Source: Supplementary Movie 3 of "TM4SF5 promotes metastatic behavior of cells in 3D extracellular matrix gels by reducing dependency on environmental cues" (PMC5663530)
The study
The authors embed human SNU449 hepatocellular carcinoma cells, without TM4SF5 (control, SNU449Cp) or made to express it (SNU449Tp), in 3D extracellular matrix gels. They film the cells and test how intracellular signalling and the surrounding matrix affect their behaviour.

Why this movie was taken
It belongs to a set of inhibitor tests on signalling around RhoA. Cells sit in 3D Matrigel with Y27632, an inhibitor of ROCK, a kinase downstream of RhoA. The supplement's caption says the cells are SNU449Cp, but the main text cites this movie when discussing SNU449Tp, so the cell line is not certain. Single panel, time-lapse DIC (transmitted light), no fluorescent marker; 20 min per frame for about 17 h at 37°C. The printed clock, read as h:min, runs from 00:00 to 16:40. Scale bar 100 µm. The movie was matched by file order and clock.

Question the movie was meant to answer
Do the shape, movement and arrangement of cells in 3D Matrigel change over time when ROCK is inhibited, and how?

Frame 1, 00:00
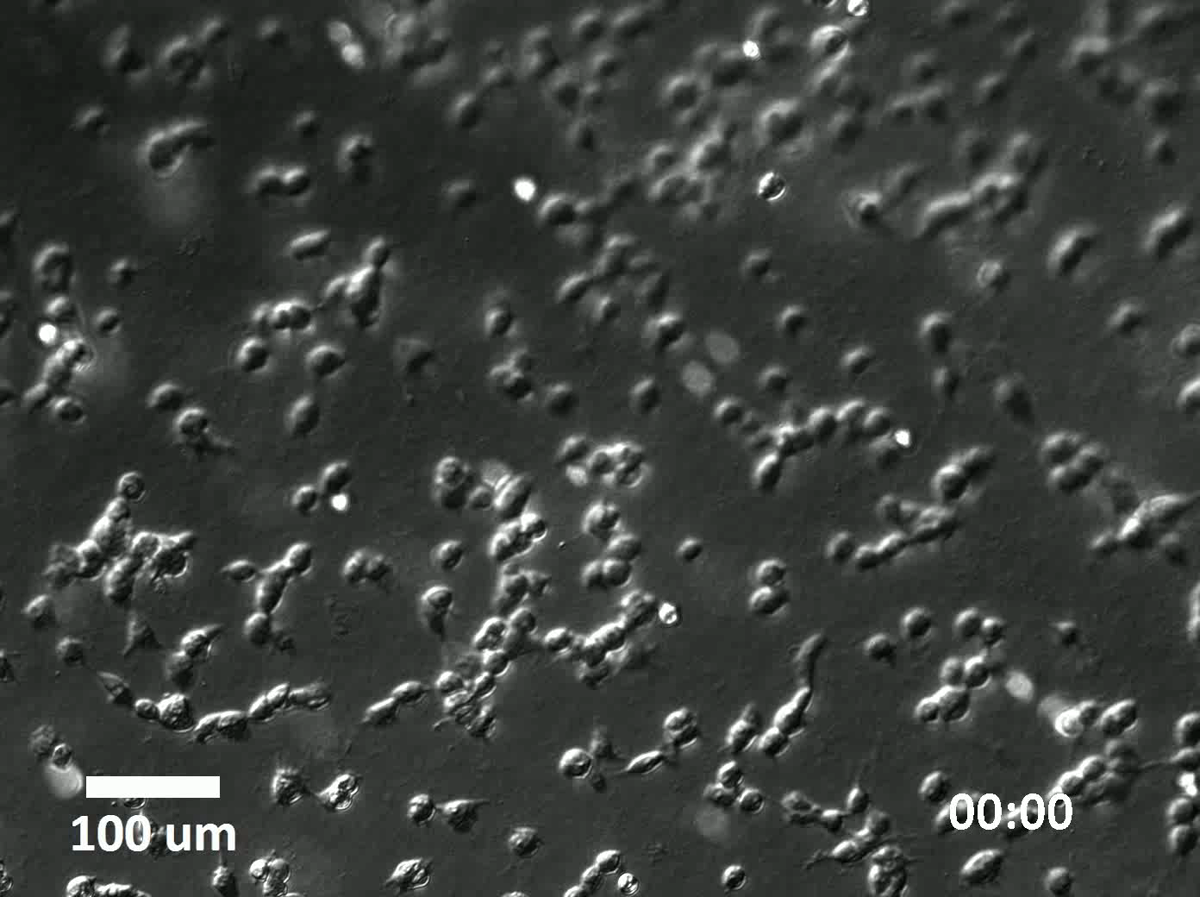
These are human hepatocellular carcinoma cells held in Matrigel, a soft basement-membrane gel rich in laminin and collagen IV. Cells generally grip such a matrix through integrins, push out protrusions by Rac-driven actin assembly, and pull with actomyosin. RhoA sets that pull through ROCK, which raises myosin light-chain phosphorylation, stiffening the cortex, retracting the rear and tugging on matrix and neighbours. Y27632 blocks ROCK, so the test is whether cells with weakened contractility can still change shape, move and assemble. Reduced cortical tension might favour long, thin protrusions, while weaker traction might limit cell-to-cell gathering. Whether these cells express TM4SF5 is uncertain.

At the start, most cells are still compact and rounded, about 20 µm across, and many sit alone or in pairs, as expected of cells with little spread adhesion. The population is not uniform, though: some cells already touch in curved, single-file chains and small clumps, and a few taper into spindles or extend short, pointed processes into the gel. Part of this clustering may date from seeding, and the drug's exposure time before clock zero is unknown, so neither feature can yet be credited to ROCK inhibition. The few highly refractile round bodies are possibly dying or detached cells. Blurred cells lie at other depths, so their protrusions cannot be judged.

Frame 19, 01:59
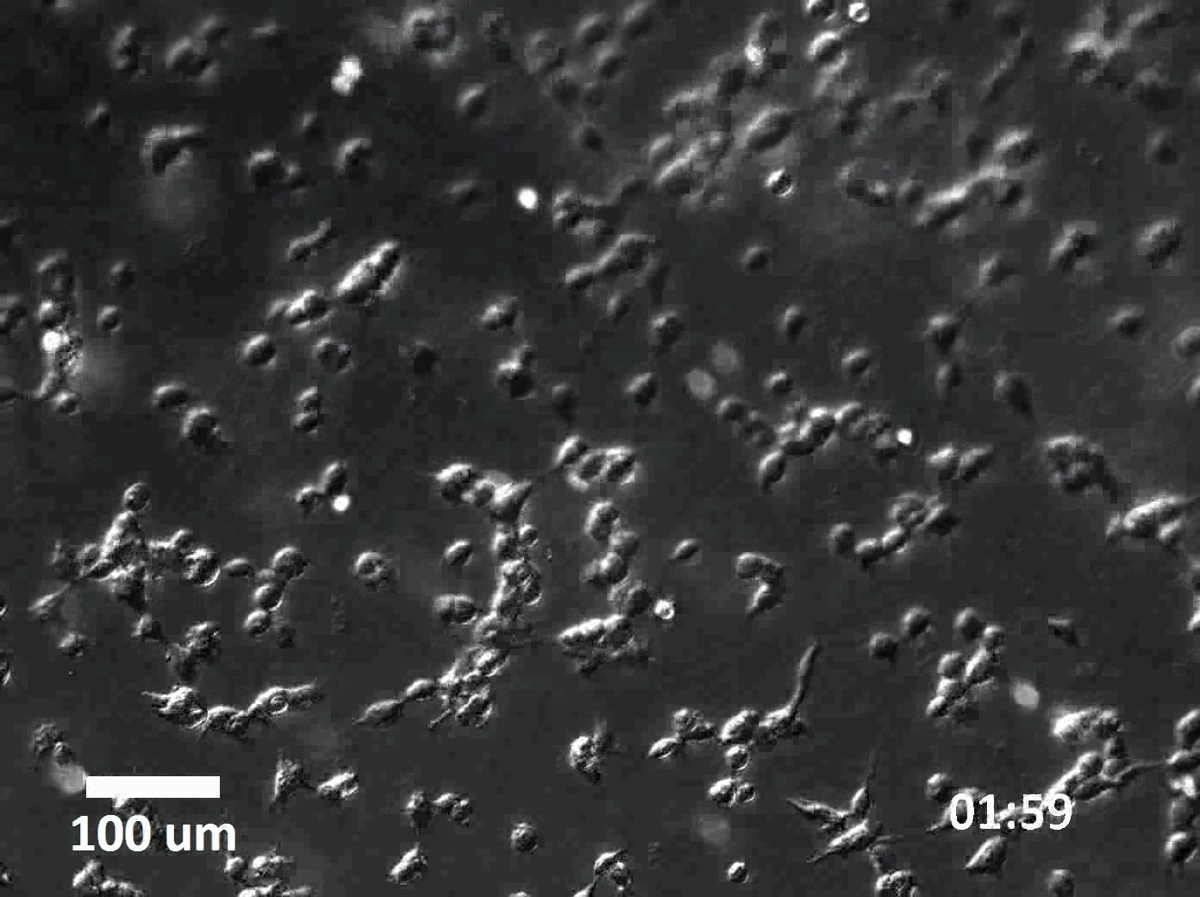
Over two hours the cells join with their neighbours and change shape more than they travel, so ROCK inhibition has not blocked protrusion or local assembly. Near the lower edge, a loose group of rounded cells becomes a star of tapered spindles with long, pointed processes. Next to it, separate small groups link into one branched chain, and a thin process now seems to span the gap from the central chain to a neighbouring clump. Rac-driven actin assembly probably powers this extension, helped by a softer cortex.

Elsewhere, the cells tighten their contacts: bead-like rows and clumps shorten and merge into thicker cords with less distinct cell outlines. Cell-cell adhesion, perhaps through cadherins, could do this with residual contractility. One isolated oval cell becomes two touching bodies after about 01:19; division is possible, but so is a constriction within one cell or separation of overlapping cells. Many lone cells remain round and nearly stationary. In the study's untreated films, control cells stay almost all round over a similar period, whereas TM4SF5 cells put out short processes and form chains. What the drug adds here therefore depends on which cell line this is.

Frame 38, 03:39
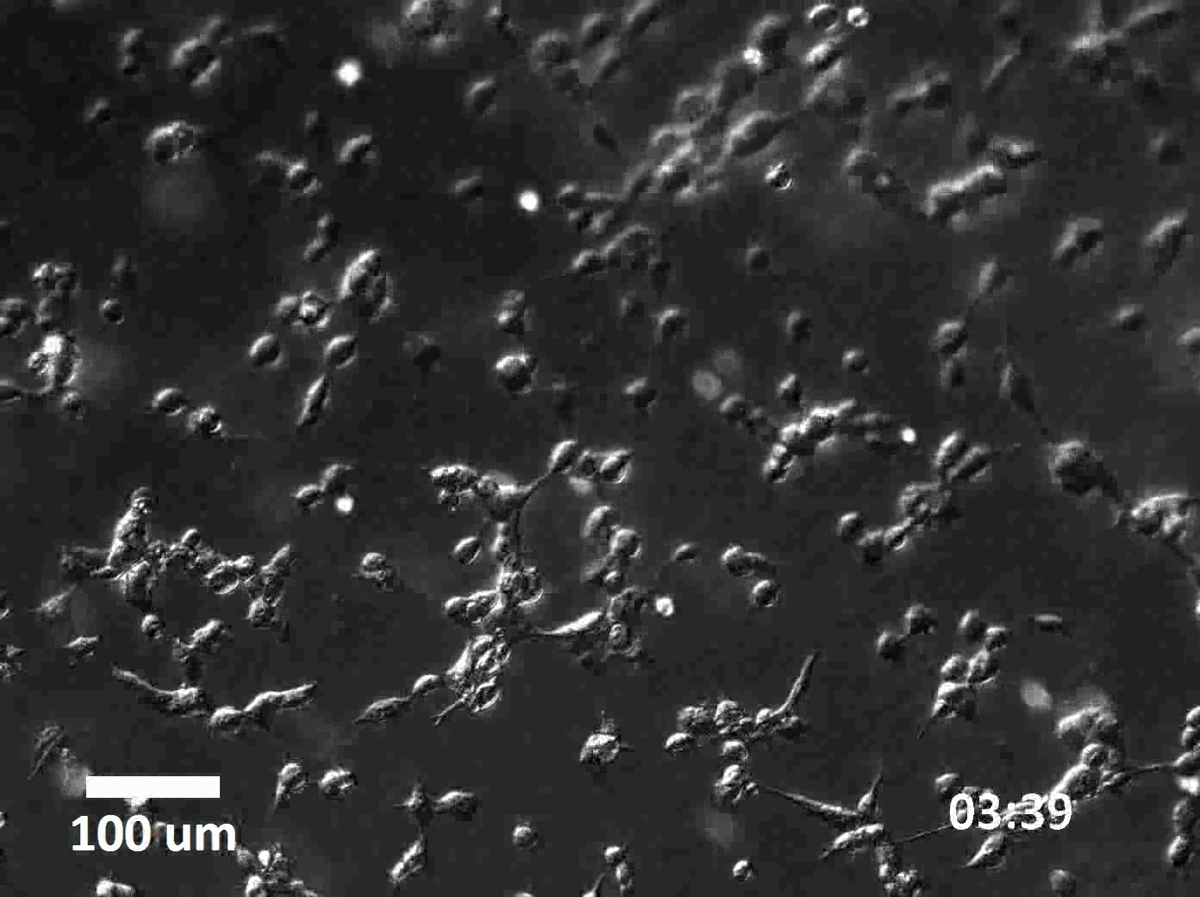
The cells are now linking separate chains into a network, and they do it by reaching across gaps with long processes while most cell bodies stay put. The central chain sends a tapered bridge to the neighbouring column by about 02:39, and its upper thin link thickens, so the two nearly enclose a cell-free space. Near the lower edge, the star of spindles joins the branched chain through a long process and sends another thin one toward the group on its far side. At the right, a spindle stretches toward a clump that is rounding up.

These processes run straight, which hints at tension, perhaps from residual myosin activity through other kinases such as MLCK or MRCK. In monocytes, Y27632 also draws out long trailing ends, a sign of impaired retraction (PMC4848558), so extension alone need not mean stronger protrusion.

Elsewhere, cells of the left-hand chain close up and merge outlines, and an elongated clump rounds up. The two touching bodies that could have been daughter cells become one narrow spindle about 40 µm long by 02:59, pointing at the round cell above. That makes division less certain: they may always have been one cell, or two daughters that lined up end to end. Many lone cells remain round, so spreading is still uneven.

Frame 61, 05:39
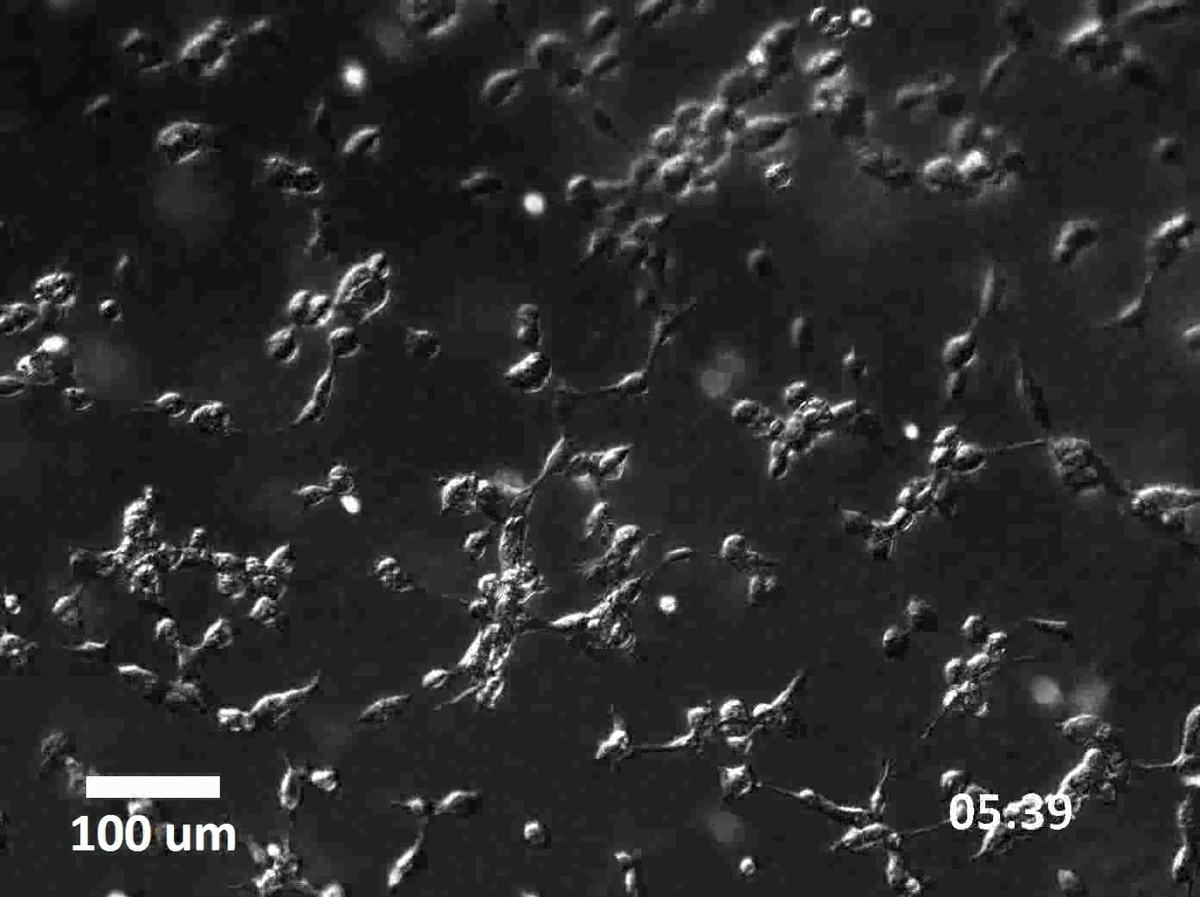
The network is still growing, now by recruiting cells that had stayed round and alone. Above the central chain, scattered round cells put out processes after about 04:39, and by 05:39 an elongated cell joins them into a thin string running from the upper cluster toward the chain's upper end. Near the lower edge, a lone spiky cell polarises and connects to the neighbouring clump through a straight process. At the right, a faint link thickens into a clear bridge to the large clump. Delayed spreading probably reflects time needed to build integrin adhesions.

The links are also remodelled. The left-hand arc opens a gap as a long process shortens, and a spindle separates from the central chain's lower end. So retraction is not abolished, consistent with residual myosin activity, incomplete ROCK inhibition or weak adhesions letting go. Several rows also bunch into compact clumps, notably at the upper right, showing that cohesion persists. Few cell bodies travel far.

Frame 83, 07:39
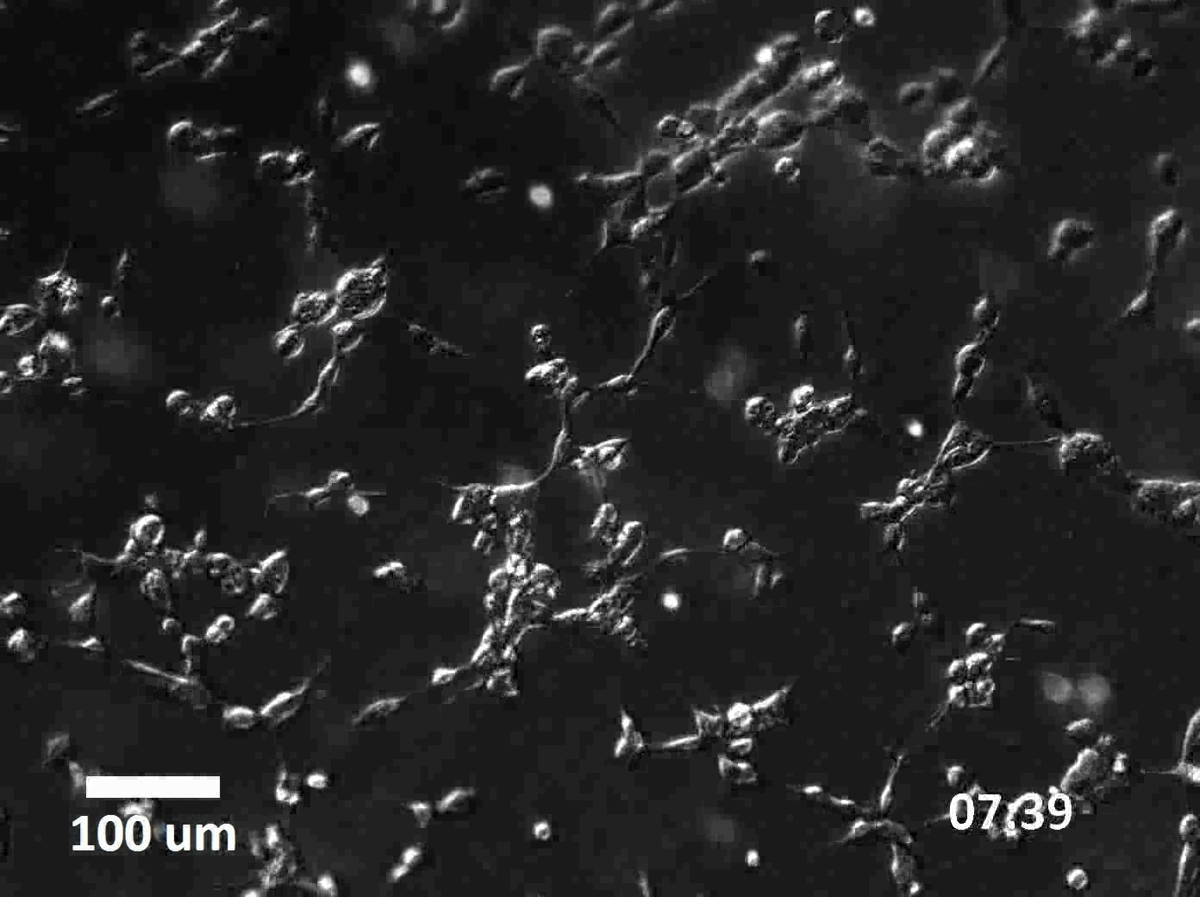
The cells are joining strings into longer cords, while other links fail, so the network is being remodelled rather than simply filled in. The string below the upper cluster now runs almost continuously into the central chain, whose curved bridge has smoothed. At the right, a vertical spindle group reaches the clump below it. At the left, a tapered cell and a neighbouring pair, which already had thin processes pointing at each other, join into one link by about 06:19, so this gap is bridged from both sides. A nearby lone round cell also polarises into a spindle, so late spreading continues.

Near the lower edge, the process joining the branched chain to the star opens a gap by about 06:19. The cell on the chain's side loses its point and squares up against its neighbours, while the star's arm keeps pointing across the gap. A small forked group shortens into rounder bodies. Links probably last when adhesion at both ends outlasts the pull along them; residual myosin or weak attachment could explain the losses. Cell bodies still move little, so the rearrangement comes mainly from making, shortening and losing processes.

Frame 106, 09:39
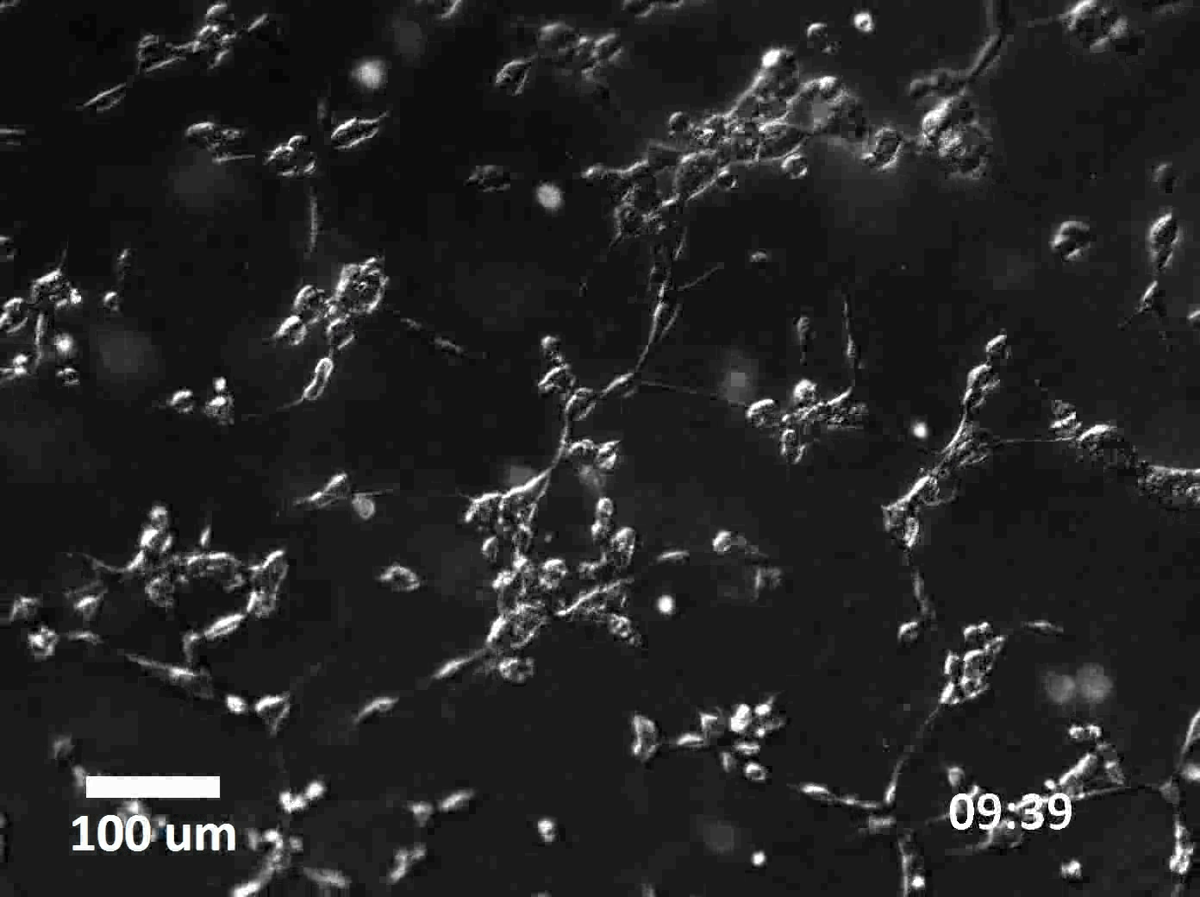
The cells are now linking larger clusters into a longer network, again by bridging gaps rather than relocating. From the bend of the central chain, a short process becomes a fine, straight strand about 80 µm long, reaching the isolated clump to its right by about 08:39 and persisting. Over the same hour, the right-hand column extends down to formerly separate cells, and the clump below meets the upward arm of the star, leaving only a small gap in an almost continuous line. Processes pointing at each other from both sides may be following matrix fibres aligned by traction, or simply stabilise on contact; DIC cannot show which.

Persistence suggests that adhesion at both ends is holding, and that such long extensions need little ROCK activity if the drug is effective. Compaction continues too: the spindle beside the right-hand clump shortens against it, and the forked lower group rounds up and loses its pointed processes. At the left, the arc thins as one of its cells becomes a discrete oval body.

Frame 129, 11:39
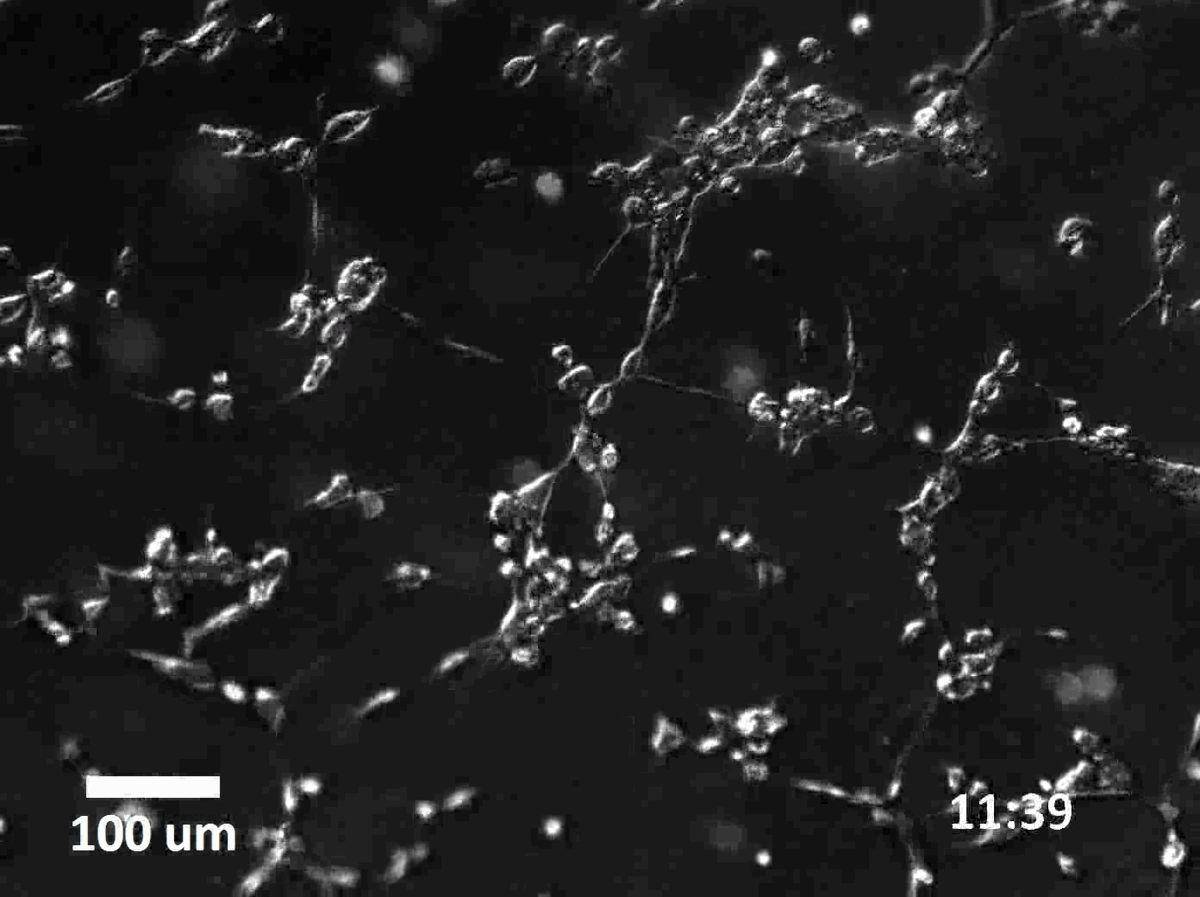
The cells are now pulling the central network tighter while joining new neighbours, so cohesion and some contraction persist. The chain's left corner draws inward by about 20 µm and loses its thin process toward the outlying cells. Below its bend, cell bodies bunch while the links between them become thin and straight, and by about 11:19 a fine process closes the loop on its right side. Such taut threads between rounded cells suggest residual actomyosin tension, though passive adhesion and gel recoil could contribute.

Above the bend, the string to the upper cluster becomes a double cord by about 11:00, with two long strands running side by side and cells packed between them; cells lining up along an existing link would thicken it this way.

At the right, cells of the descending column close the remaining gap to the clump below. At the upper left, the vertical spindle's process reaches the cluster beneath it. The long strand from the central bend persists, so its end attachments hold. Elsewhere links fail: the left-hand arc breaks at its thin process.

A round cell right of the central cluster becomes touching bodies between 10:39 and 10:59, possibly by division, though fragmentation, or a faint neighbour already beside it coming into focus, cannot be excluded.

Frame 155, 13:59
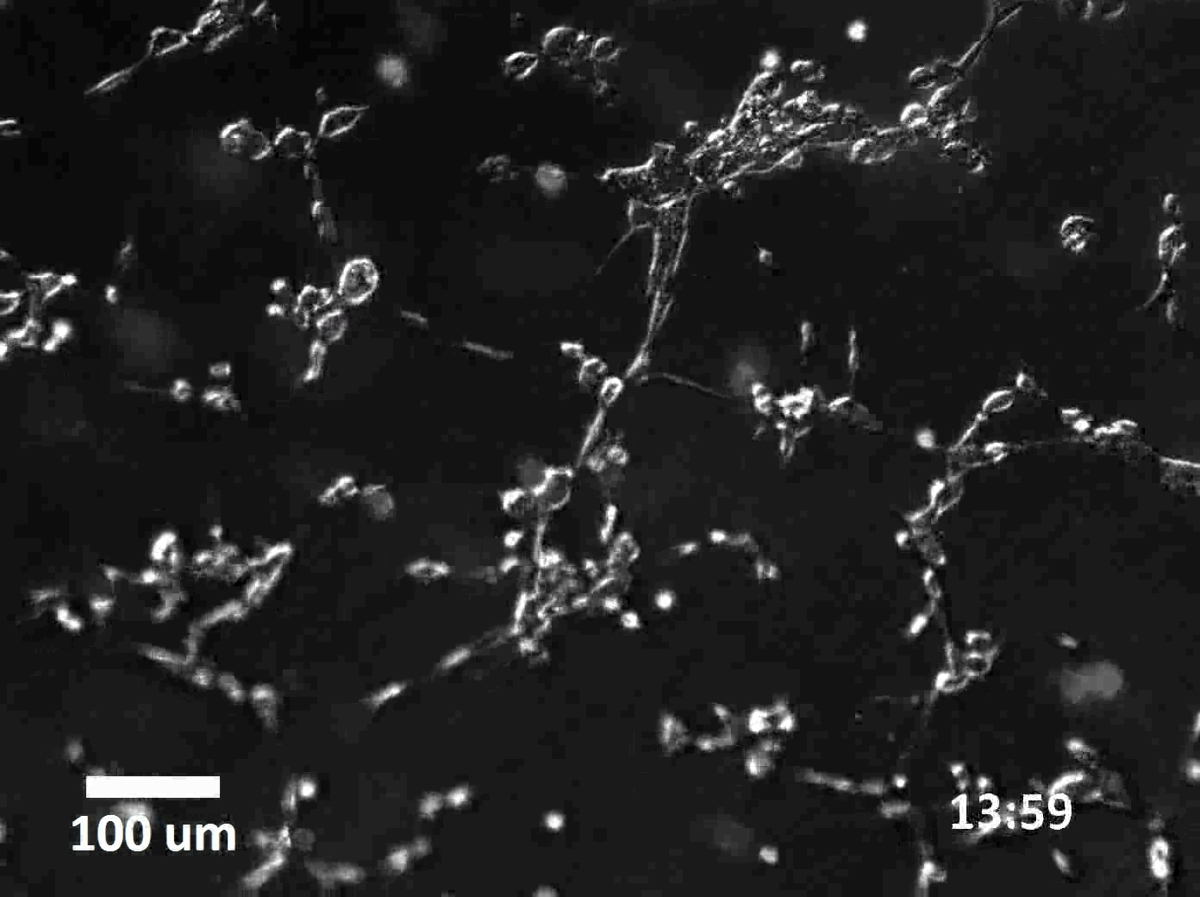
The cells are now drawing the existing network into straighter, thinner cords while still adding stragglers. Below the central bend, the curved link becomes a straight cord running into the lower cluster, and the cells of the right-hand column stretch end to end and meet the clump beneath it in one line. That straightening fits tension shared along chains whose junctions hold, from residual myosin activity or passive elasticity; DIC cannot separate these.

Recruitment continues beside the central cluster. The separate cells on its right link into a curved string from about 12:39, a lone cell on its left joins it by a thin process, and the outlying spindle below now lines up almost continuously with its tail. The long strand from the bend still holds.

Other links weaken. The process from the clump beneath the right-hand column to the star thins from about 12:39 and is only faint fragments by 13:59, while the same clump starts a new, fine process to its left. At the upper left, the vertical process thickens into a small body and pulls back from the cluster below, while a tapered cell nearby rounds up. Retraction therefore still operates, despite the drug, and cell bodies still travel little.

